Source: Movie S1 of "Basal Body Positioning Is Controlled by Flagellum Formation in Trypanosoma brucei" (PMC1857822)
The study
The authors use tetracycline-inducible RNAi to silence flagellum and basal body genes in cultured procyclic (insect-stage) trypanosomes, and examine flagella, associated cytoskeleton and basal body position. A normal trypanosome has one flagellum, attached along most of the cell body with its distal tip free. Before dividing it builds a second, new flagellum beside the old one; normally the new flagellum's tip is held to the side of the old one by a small structure, the flagella connector.

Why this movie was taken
It shows one living cell, with an old and a new flagellum, from the TBBC RNAi line induced for 48 h. TBBC is a coiled-coil-rich protein found mainly at the basal body. Live cells were observed in culture medium. The image is a single greyscale panel without fluorescent markers, apparently phase contrast (dark cell, bright halo). No clock or scale bar is visible in the frames seen; frame interval and scale are not stated.

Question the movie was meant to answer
After TBBC silencing, how are the two flagella arranged relative to the cell body and each other, and what movement, if any, does each show?

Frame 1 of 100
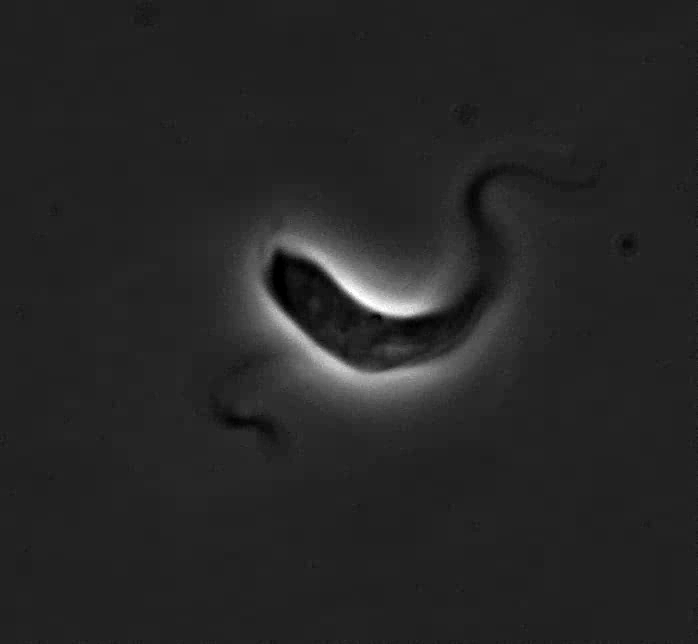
This is a procyclic trypanosome caught after building its second flagellum, and the two flagella have very different relationships to the cell. Each flagellum contains a microtubule axoneme grown from a basal body near the posterior end. In normal cells it leaves through the flagellar pocket and is fastened along the body by the flagellum attachment zone, and dynein-driven bending, usually travelling from tip to base, pulls the cell forward. A new flagellum normally grows alongside the old one, its tip tethered by the flagella connector.

Here the body is broad and blunt at what is probably the posterior, and tapers into a long, curved anterior end. The flagellum continuing beyond that taper is probably the old one, in its normal place with its distal tip free. A second thin, curved filament lies off the flank near the blunt end, well away from the old flagellum. It is probably the new flagellum, detached from the body and unconnected to its partner. Its base is lost in the halo, so its junction with the cell is not yet visible.

TBBC depletion may have disturbed attachment or connection, but one still image cannot show which. The coming frames test whether the detached axoneme can still beat.

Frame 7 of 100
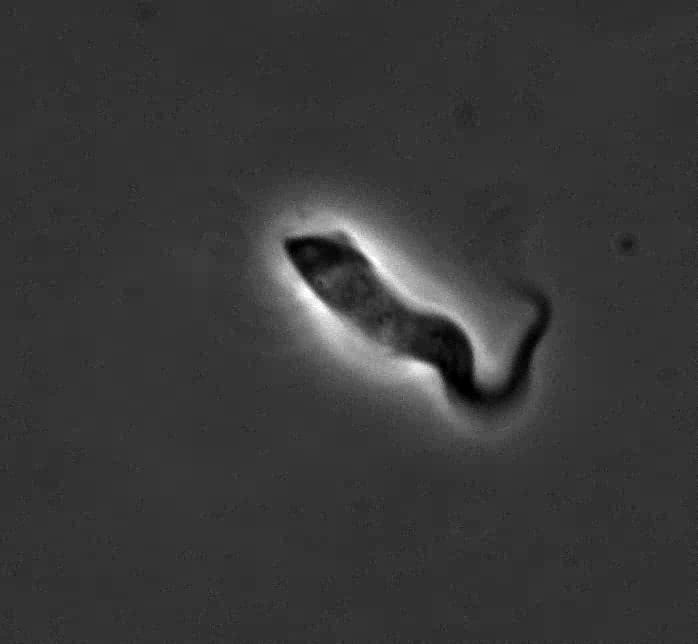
Both flagella are moving, so the detached one probably has a working axoneme. The new flagellum bends along its length, straightens and curls at its tip from one moment to the next while the body beside it barely shifts. Passive dragging would not easily do that, so dynein is probably sliding its microtubules. Its proximal part now reaches the flank near the blunt posterior, consistent with anchorage only at its base; the rest swings free and never joins the old flagellum.

The old flagellum throws tight bends, and the tapered anterior bends with it, as expected if the attachment zone still transmits its force to the body. By the latest frame the body has straightened, its anterior end has swung to the opposite side, and the cell has probably rolled. The new flagellum is no longer visible, probably out of focus or hidden by the body rather than lost.

Despite this beating, the cell stays in nearly the same place. Frames are too widely spaced to tell wave direction.

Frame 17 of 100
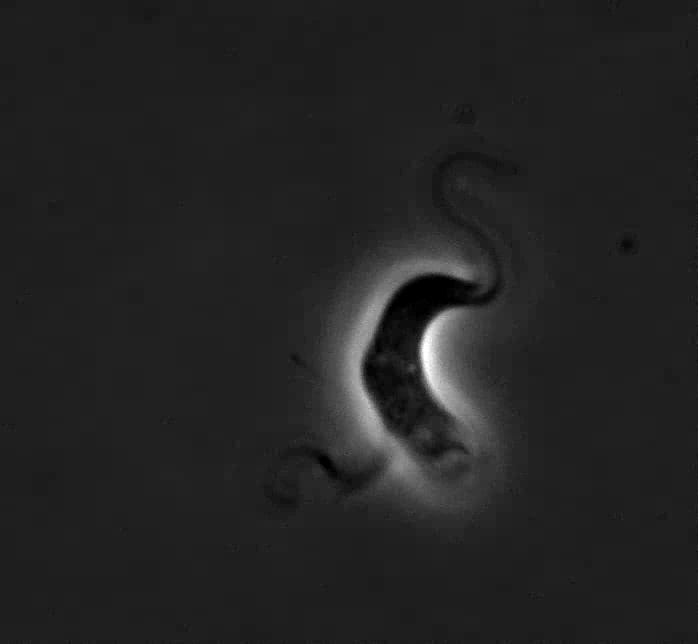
The cell has rolled over, and the new flagellum's base is now clear. The body straightens and then re-curves in the opposite sense, and the new flagellum, which had left one flank, now leaves what appears as the other. This is what a half-turn about the long axis would do, and its reappearance confirms it had only been hidden. It leaves the body roughly a third of the body's length in front of the posterior tip, probably at its flagellar pocket, and everything beyond that exit lies free in the medium.

Its axoneme forms several bends at once, going from a hook to an S-shaped wave trailing rearward, then swinging sideways with a curled tip. Several changing bends fit active dynein-driven beating better than passive pivoting. The adjacent body does not follow these bends, as expected without an attachment zone to transmit force, and the tip stays far from the old flagellum, so no flagella connector joins them.

The old flagellum still curves the tapered anterior as it beats, with its thin distal part free. After the roll the cell mostly flexes in place. A very fine thread beside the flank shifts with the body; I cannot identify it.

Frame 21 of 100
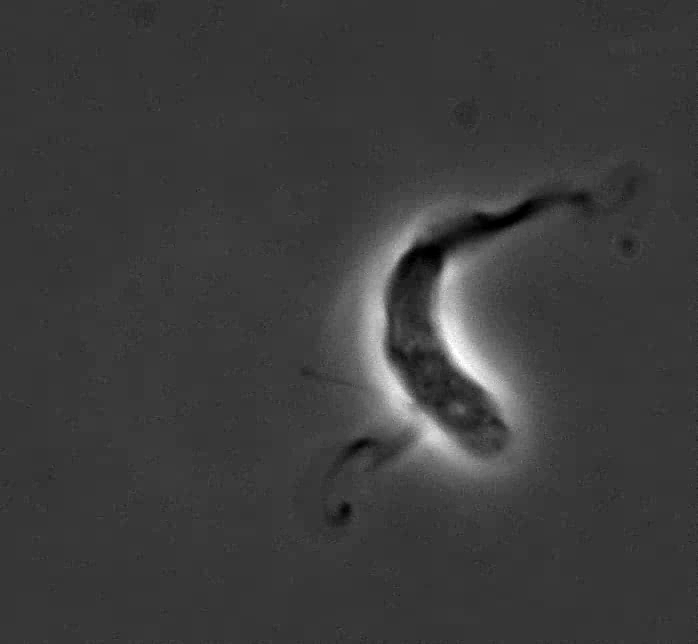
The two flagella are working independently, and the old one shapes the cell far more visibly. At first the body holds almost the same hooked posture while the new flagellum refolds from a sideways wave with a curled tip into a sharp V. Its axoneme is therefore probably making these bends itself, since body motion cannot easily account for them. It then passes through an S-shape and folds back into a hook with a curled tip, with its base staying on the flank ahead of the posterior.

The old flagellum's changes carry the body with them. The hooked anterior opens abruptly into a long, drawn-out taper, and by the latest frame small ripples run along that taper with the free tip curled beyond. This fits an intact attachment zone still coupling axonemal bending to the subpellicular microtubule cytoskeleton. Some of the apparent lengthening is probably the anterior turning into the focal plane.

The cell turns and flexes but still makes little net progress, perhaps partly because the misdirected new flagellum adds drag or opposing thrust.

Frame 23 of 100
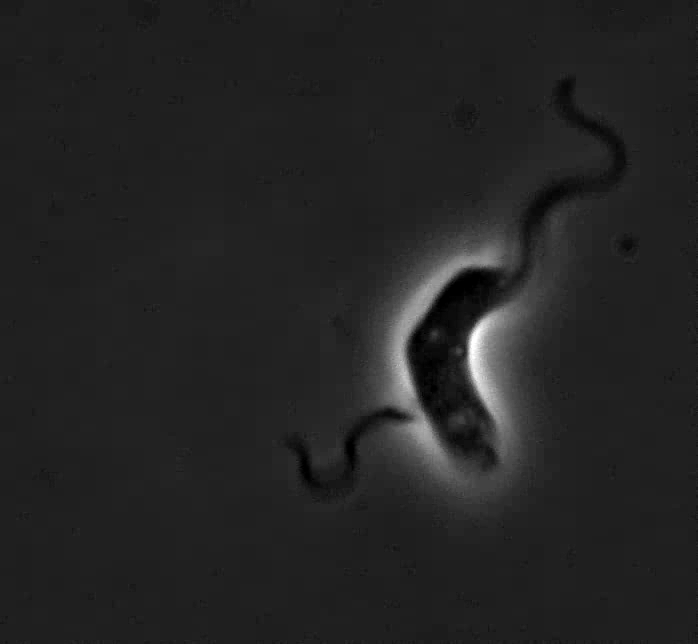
Both axonemes now carry regular waves, which makes active beating in the detached new flagellum more convincing. It passes from a sharp fold near its base, with an arc beyond, to a smooth wave of alternating bends, while its base stays on the flank ahead of the posterior. Dynein-driven sliding is probably regulated well enough to propagate bends without body attachment or a connector, although these frames cannot show their direction.

The body first tightens into a C and then opens, swinging its posterior to and fro. The old flagellum probably drives much of this, but the new flagellum could also push through its base.

The old flagellum's wave runs along a narrow anterior extension and out to the tip. How far the body extends beneath it is unclear, so these ripples alone do not establish an intact attachment zone. The cell reorients with little net travel.

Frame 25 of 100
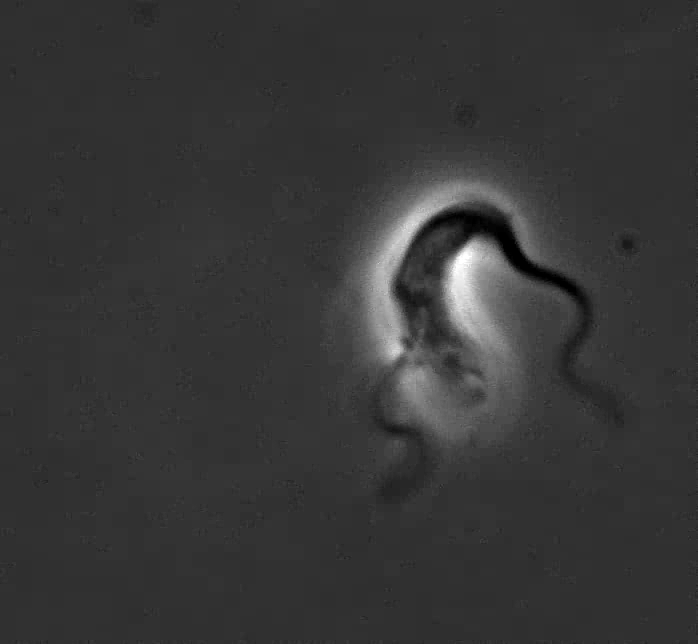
The old flagellum now appears to steer the anterior and draw the cell a little way forward. The drawn-out anterior first bends sharply along with the flagellum, then arches right over until the free tip points toward the posterior. The thick, dark taper follows the bends near its root, so cell body probably does lie beneath this stretch. That supports a working attachment zone more strongly than the ripples I doubted earlier. The posterior and the new flagellum's base both follow forward by a fraction of a body length, though tilting could account for part of this.

The new flagellum curls up, then uncurls into a blurred S trailing behind the cell, still held only at its flank exit and far from its partner. The rolling body may have swung it round, but its changing curvature still favours active beating. The posterior's faded, broken look is probably tilt out of focus, not lysis. The fine thread reappears near the new flagellum's base, still unidentified.

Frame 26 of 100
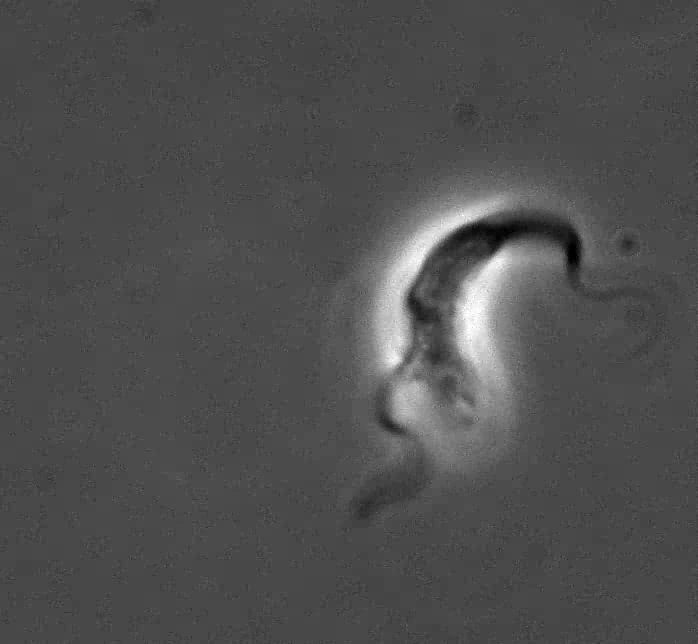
The old flagellum reshapes the anterior quickly while the new one holds much of its wave, so the two axonemes are not beating in step. The anterior goes from a rippled extension to a broad arch ending in a sharp downward hook. Thick, dark cell body follows the arch into this hook, and only a thin, faint filament runs beyond it. This probably marks where the attached stretch gives way to the free tip, supporting a working attachment zone, although defocus could exaggerate the step. Wave direction is still ambiguous.

The new flagellum keeps its S-shape and its exit on the flank. Its near bend tightens slightly and its blurred distal part extends farther rearward, still far from its partner. This small change alone could be partly passive.

The body shifts sideways and opens slightly, but the posterior does not follow forward, so the advance I suggested earlier has not continued here.

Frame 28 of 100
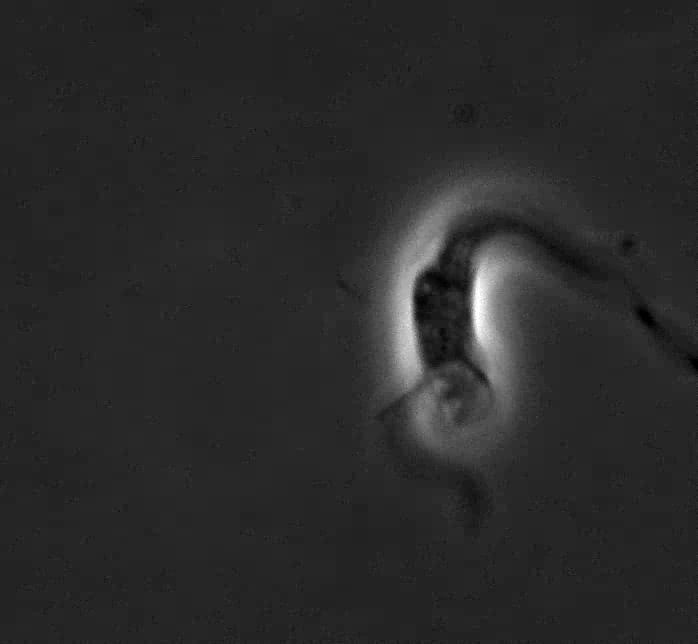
The old flagellum opens the anterior hook and throws the front of the cell outward, while the new flagellum rearranges its own wave. The anterior unfolds through a C-shaped arch into a long, shallow curve, and its distal end leaves the field. Dark stretches now recur far out along it, probably where the bent filament crosses focus, so darkness alone does not mark the body-flagellum boundary as I suggested last time.

The new flagellum runs nearly straight from its flank exit, turns sharply, then passes beneath the posterior in a blurred S. Its distal end has swept across behind the cell while its base has moved only slightly. This fits dynein-driven bending of an axoneme anchored only at its base, although rolling could contribute.

The posterior comes briefly into focus as a smooth, intact cylinder before rounding and fading again, which supports tilt rather than lysis. The cell rocks and reshapes without clear progress.

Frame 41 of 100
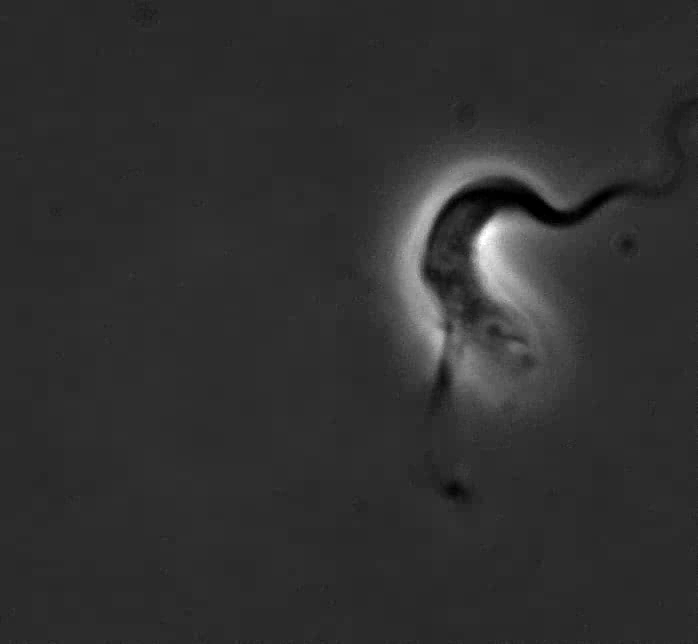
The whole cell rolls over and back, and the new flagellum keeps beating throughout. The body straightens, then bends in the opposite sense with the new flagellum on what appears as the other flank; later it straightens again, and both return to their earlier arrangement. Exchange of both the curve and the flank fits a half-turn about the long axis, then its reversal. During the turned-over stretch the new flagellum's base is hidden and only its free part shows, bending beside the flank. The posterior stays in focus as an intact, tapered end through this stretch, so its earlier bluntness was at least partly tilt.

Once the body settles into nearly the same C-shape, the new flagellum goes from almost straight, to bent with a trailing distal part, to swung rearward with its middle out of focus. Body motion cannot easily produce that sequence, so dynein is probably bending this axoneme in three dimensions. The dark spot at its tip probably marks a distal stretch turned toward the viewer.

The old flagellum meanwhile folds into an anterior hook and reopens into waves, with the thick taper following its bends, as expected if it remains attached there. Despite this reorientation the cell makes little net progress.

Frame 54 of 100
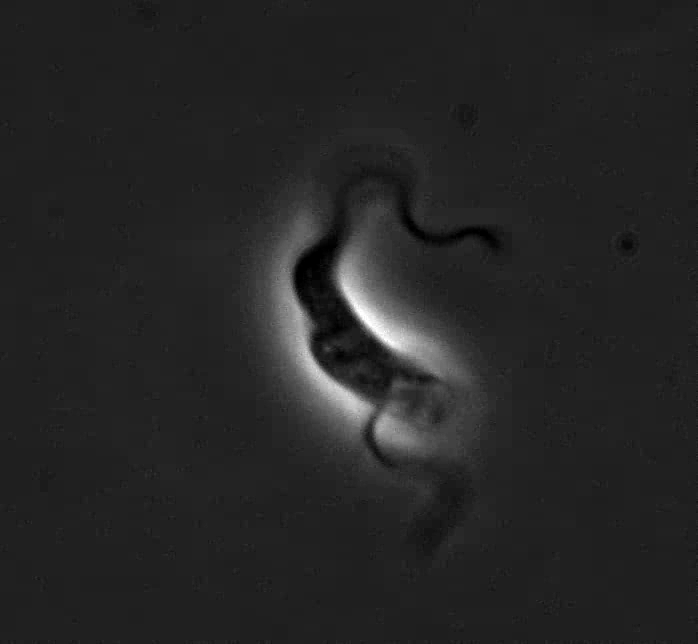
The new flagellum keeps beating from its flank exit while the body beside it holds one gentle curve, so dynein in its own axoneme is probably still doing the bending. It coils into a loop beside the flank, unrolls rearward with a curled tip, then dips out of focus behind the cell. Later it forms a deep C next to its base, which relaxes to a shallower bend by the latest frame. Its tip never nears the old flagellum.

The old flagellum meanwhile straightens the anterior, curves it over into an arch and finally carries a multi-bend wave out to its tip. The two beats remain uncoordinated.

The cell drifts late in this interval, but mostly sideways, toward the flank bearing the new flagellum, so this is not effective forward swimming. Unbalanced thrust or medium flow could cause it.

At times the exit seems to give off two fine strands, either a folded new flagellum or that unidentified thread. The posterior stays pale, probably from tilt, though a swollen compartment is possible.

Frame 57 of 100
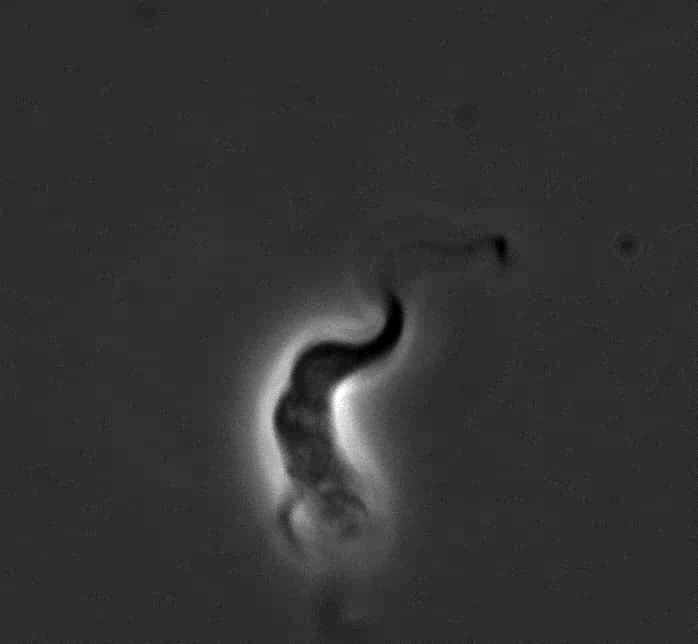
The cell now backs up, its posterior leading, while both flagella keep beating. The new flagellum starts with its distal part trailing behind the posterior, then sweeps to the opposite side of its flank exit while the body barely changes posture. Its own dynein motors probably drive that stroke. It then swings rearward again in an S, and finally keeps a tight bend at its base while its distal part leaves focus.

The old flagellum's arch gives way to an S-bend in the thick anterior taper, with a thin filament beyond, as expected if the taper is still attached and only the distal part is free.

The posterior moves rearward while the old flagellum's tip ends near where it started, so unfolding of the anterior explains part of the shift. A rear-pointing new flagellum beating tip-to-base could also pull the posterior backward, but wave direction is unresolved and flow or rolling could contribute. The two flagella remain unconnected.

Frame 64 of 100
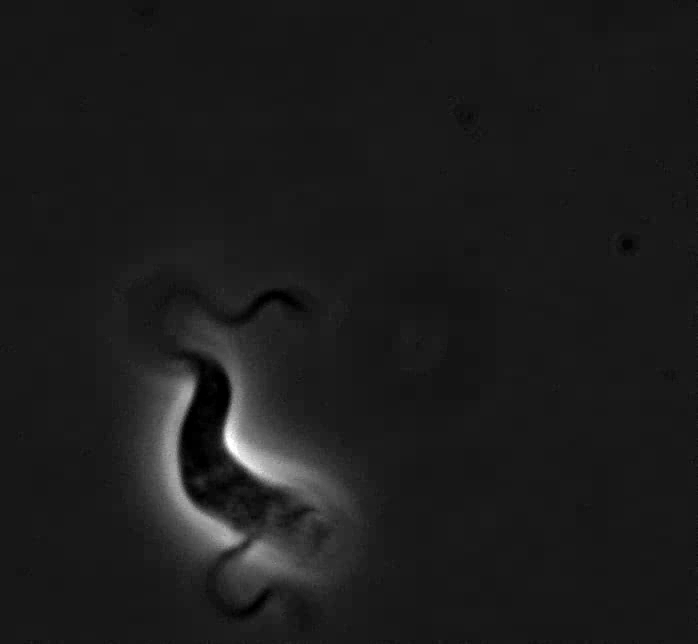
The cell turns and slides instead of swimming forward, perhaps because the new flagellum acts as a second, misdirected motor. Its posterior swings away from the flank bearing the new flagellum, then partly back, while the body drifts unevenly toward that flank by roughly a third of its length. The rearward motion I noted last time does not continue clearly. Unbalanced thrust would fit, but flow remains possible.

While the body holds nearly the same C-shape, the visible part of the new flagellum goes from bent to almost straight, then buckles; by the latest frame it curls into a deep hook. Its distal end leaves the field at times, so its full wave is not always seen. These changes again point to dynein in its own axoneme, with anchorage only at the flank exit.

The old flagellum alternates between arches and multi-bend waves, and the thick taper follows its bends, as expected if still attached. No contact between the two flagella is seen.

The posterior twice sharpens into a smooth, intact end, and fades when the new flagellum's base and exit are clearest. Rocking or partial rolling explains this better than the swollen compartment I suggested; a small pale vesicle inside remains unidentified.

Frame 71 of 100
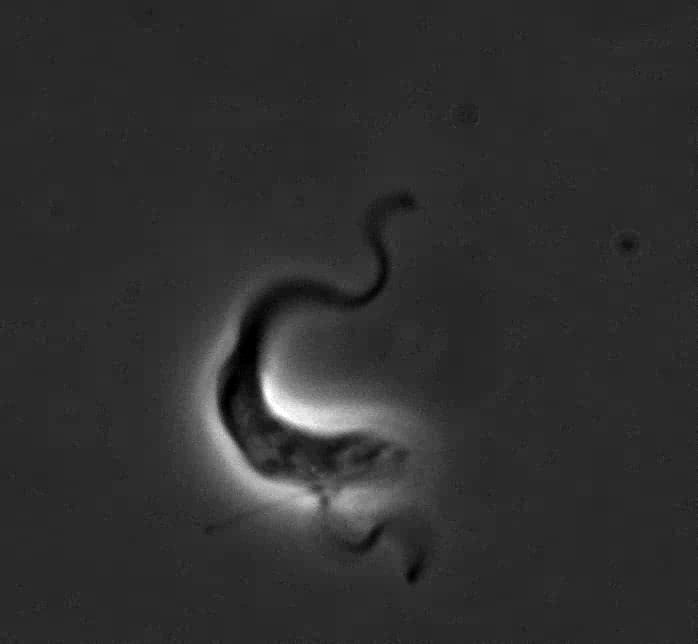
The two axonemes still beat out of step, and the cell now slips backward and away from the flank bearing the new flagellum. The body twice takes up nearly the same S-shape, yet the new flagellum hooks toward the anterior side of its exit the first time and toward the posterior the second. The old flagellum's cycle therefore does not set this beat, which strengthens the case for independent dynein activity. By the latest frame the new flagellum carries an S-wave, still held only at its exit.

The old flagellum folds the anterior back tightly, reopens it, then sends a wave into the free tip; the taper bends too, so it is probably still attached.

The sideways drift noted earlier has reversed, making steady flow a poorer explanation than shifting, unbalanced thrust.

The fine thread twice appears alongside the whole new flagellum, now converging on its exit. It is thus a separate structure rather than a fold, possibly drawn-out membrane.

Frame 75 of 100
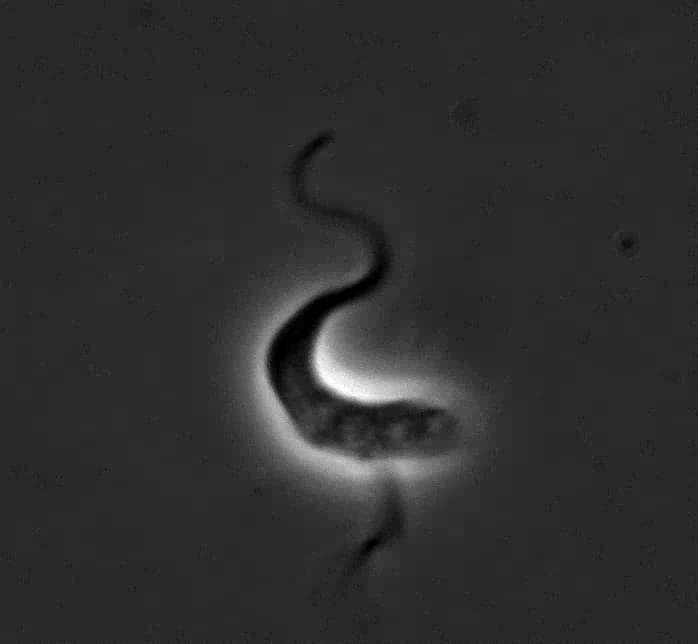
The new flagellum completes another large stroke of its own, while the body keeps roughly the same bent posture. Its S-wave extends into a nearly straight shaft with a hooked tip, curls toward the posterior in a deep C, then bends so that its blurred distal part points the opposite way. Its base stays at the flank exit throughout. Dynein in this axoneme is the likeliest driver, although the body's rocking probably helps with the last swing. When the exit comes into focus, a short pale strand bridges flank and flagellum, perhaps membrane around the pocket opening.

The old flagellum sends changing multi-bend waves out to its tip, and the dark taper bends with it, as expected if still attached. The posterior swings away from the new flagellum and partly back, and the cell ends slightly farther rearward, so backward slipping resumes unevenly.

The fine thread keeps nearly the same direction from the exit while the new flagellum changes shape, so it is probably passive and rooted near the exit.

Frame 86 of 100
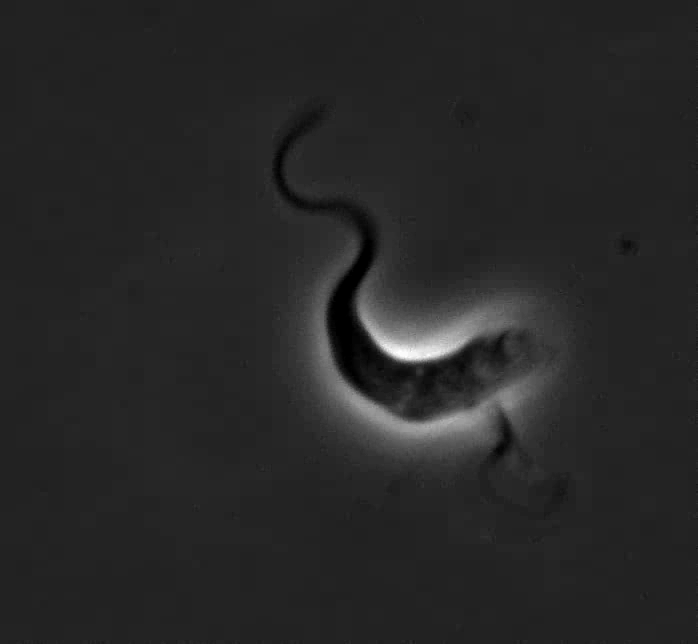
The two flagella go on beating independently while the cell slips backward. The old flagellum returns several times to almost the same multi-bend wave, yet the new one is different each time: nearly straight with a hooked tip, arched far behind the body, and finally folded tightly beside its exit. Its base stays on the flank and its tip never nears its partner, so this wave is probably shaped by its own dynein, not by the old flagellum's cycle.

The old flagellum also folds the anterior sharply and reopens it. During that fold, a dark band continues from the anterior along the paler body margin. This is probably the flagellum with its attachment zone, though an edge-on anterior would look similar.

The posterior moves rearward and swings away from the new flagellum. Background specks stay put, ruling out stage drift but not flow if they are stuck to the glass. Unbalanced thrust remains likely. When the new flagellum extends, fine strands bridge its exit, perhaps stretched pocket membrane.

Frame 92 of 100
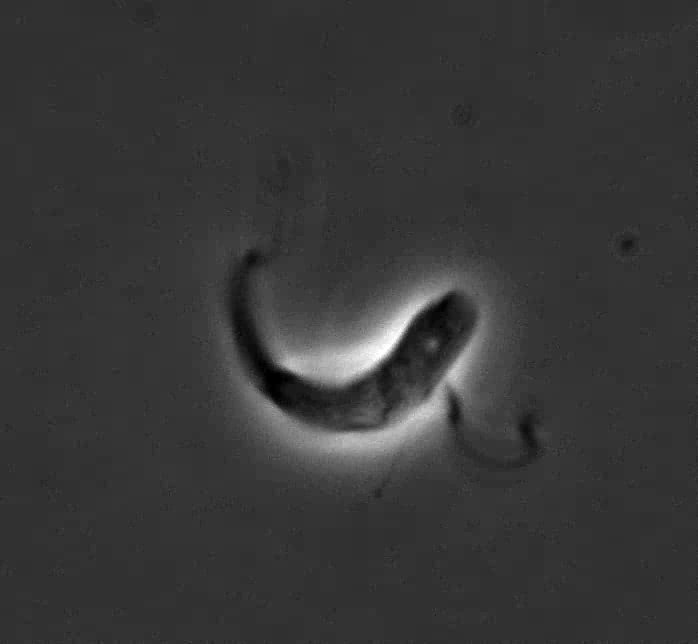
The cell reverses its backward slip and advances. It first slides a little farther rearward, then body, posterior and new flagellum exit all move anteriorly by a fraction of a body length, so this is more than a change of posture. The old flagellum probably supplies much of this pull, because the advance comes as its wave deepens and folds the thick anterior into a tight C, which then opens. Its free distal part finally dips out of focus.

The new flagellum keeps its own rhythm. It folds beneath the body toward the anterior, sweeps rearward as an almost straight shaft while the body barely changes shape, then curls into a deep U. Its axonemal dynein probably drives this, with its base still on the flank and its tip far from its partner.

The posterior sharpens into a smooth, intact end containing the small pale vesicle, again favouring tilt over swelling. The fine thread now points to the flank ahead of the exit, so my rooting it near the exit looks less certain.

